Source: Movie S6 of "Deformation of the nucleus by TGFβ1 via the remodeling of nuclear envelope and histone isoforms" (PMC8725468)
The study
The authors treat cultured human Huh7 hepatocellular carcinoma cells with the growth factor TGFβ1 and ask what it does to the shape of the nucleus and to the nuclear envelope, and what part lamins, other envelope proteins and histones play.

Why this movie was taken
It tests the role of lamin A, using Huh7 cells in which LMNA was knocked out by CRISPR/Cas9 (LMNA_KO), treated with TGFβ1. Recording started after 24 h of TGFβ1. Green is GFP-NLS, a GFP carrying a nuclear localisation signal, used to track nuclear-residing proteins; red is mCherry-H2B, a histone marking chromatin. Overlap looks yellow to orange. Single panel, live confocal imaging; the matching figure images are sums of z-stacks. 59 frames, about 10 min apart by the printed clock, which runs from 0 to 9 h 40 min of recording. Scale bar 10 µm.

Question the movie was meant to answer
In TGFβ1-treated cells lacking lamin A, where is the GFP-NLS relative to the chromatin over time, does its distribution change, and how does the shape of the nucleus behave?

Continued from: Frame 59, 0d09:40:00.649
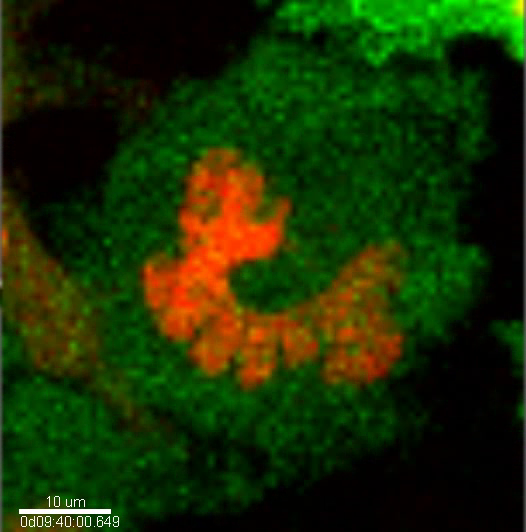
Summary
The nuclear envelope separates soluble nuclear proteins from the cytoplasm, while pores import GFP-NLS and the lamina resists cytoskeletal force. At the start, this lamin A-deficient Huh7 cell still retains GFP-NLS within a bent nucleus. The nucleus curves into a crescent over 30 min and pushes out a lobe poor in H2B but full of GFP-NLS. Between 30 and 40 min GFP-NLS leaves the nucleus, the cytoplasmic pool rises to match, and H2B in that lobe becomes denser than elsewhere. Rupture of this bleb is the likeliest cause, though the tear itself is not seen and import failure remains possible. GFP-NLS does not reaccumulate through 9 h 40 min.

The nucleus meanwhile narrows and lobulates, clearly by 3 h 10 min. Its lobes round, stretch and hinge, and necks and clefts close and reopen (4 h 30 min to 6 h 20 min), but chromatin stays continuous and does not condense for mitosis. The cell keeps protruding and retracting, and from 8 h 40 min the end lobe often deforms alongside the nearby margin, though an equally tight margin at 7 h 30 min left it little changed. Cytoskeletal load on a soft shell would explain this, but neither the cytoskeleton nor the envelope is labelled.

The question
GFP-NLS over the chromatin is 2.5 to 3 times the adjacent cytoplasm at first, drops to about 1.4 times between 30 and 40 min, then levels off near 1.2 times and stays dispersed to the end. Frames at 0 and 40 min show the change; those at 3 h 10 min, 4 h 50 min, 7 h 20 min and 9 h 40 min show its persistence. The nucleus goes from a bean to a crescent and then a deeply lobed crescent that reshapes continually: its outline nearly doubles in length while its projected area changes little. The movie answers clearly for distribution and shape in this cell.

It answers only partly for mechanism. The study's companion movies help: a TGFβ1-treated cell carrying mCherry-lamin A also loses GFP-NLS, gathers lamin A at the ruptured lobe, and refills from about 1.4 to 2.7 times the cytoplasm over 2.5 h. TGFβ1-treated cells not knocked out for LMNA also become deeply lobed, whereas an untreated field keeps smoother nuclei. So failed recovery, more than lobulation, is what sets this cell apart. Single cells, one of them with added lamin A, cannot prove that LMNA loss is the cause, and LMNA-knockout HT-1080 cells recover about as fast as controls (PMC4962089). An open hole, repeated rupture and failed import also remain unseparated.

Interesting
1. Barrier loss outlasts reversible folding. Nuclear shape and retention may be separable, with resealing or import defective; BAF and cGAS gather more slowly at ruptures in Lmna-null fibroblasts (PMC9617480). Confidence is high for the observation, low for the cause. Image BAF, CHMP4B and cytosolic cGAS with a larger NLS cargo, then re-express lamin A.

2. Clefts form mostly on the outer side of the crescent, whereas the bay often stays smooth. A possible micronucleus also travels about 17 µm to the bay's edge between 50 and 80 min. A centrosomal microtubule array in the bay, or actomyosin indenting from outside, could impose this polarity. Confidence is moderate for the pattern, low for the force. Label centrosomes, microtubules and actin; apply nocodazole, blebbistatin or LINC disruption.

3. H2B becomes unevenly distributed, starting at the presumed rupture site: thin in the upper lobe before the loss, dense there within 10 min, and the upper arm stays dense to the end, with transient hollows. The end lobe has thin H2B and, for most of the movie, the strongest GFP. Local condensation beside the tear would fit, but thickness and folds may mimic part of this. Confidence is high for the switch, moderate for the later pattern. Use volumetric imaging with lamin B1, a membrane marker and heterochromatin marks.

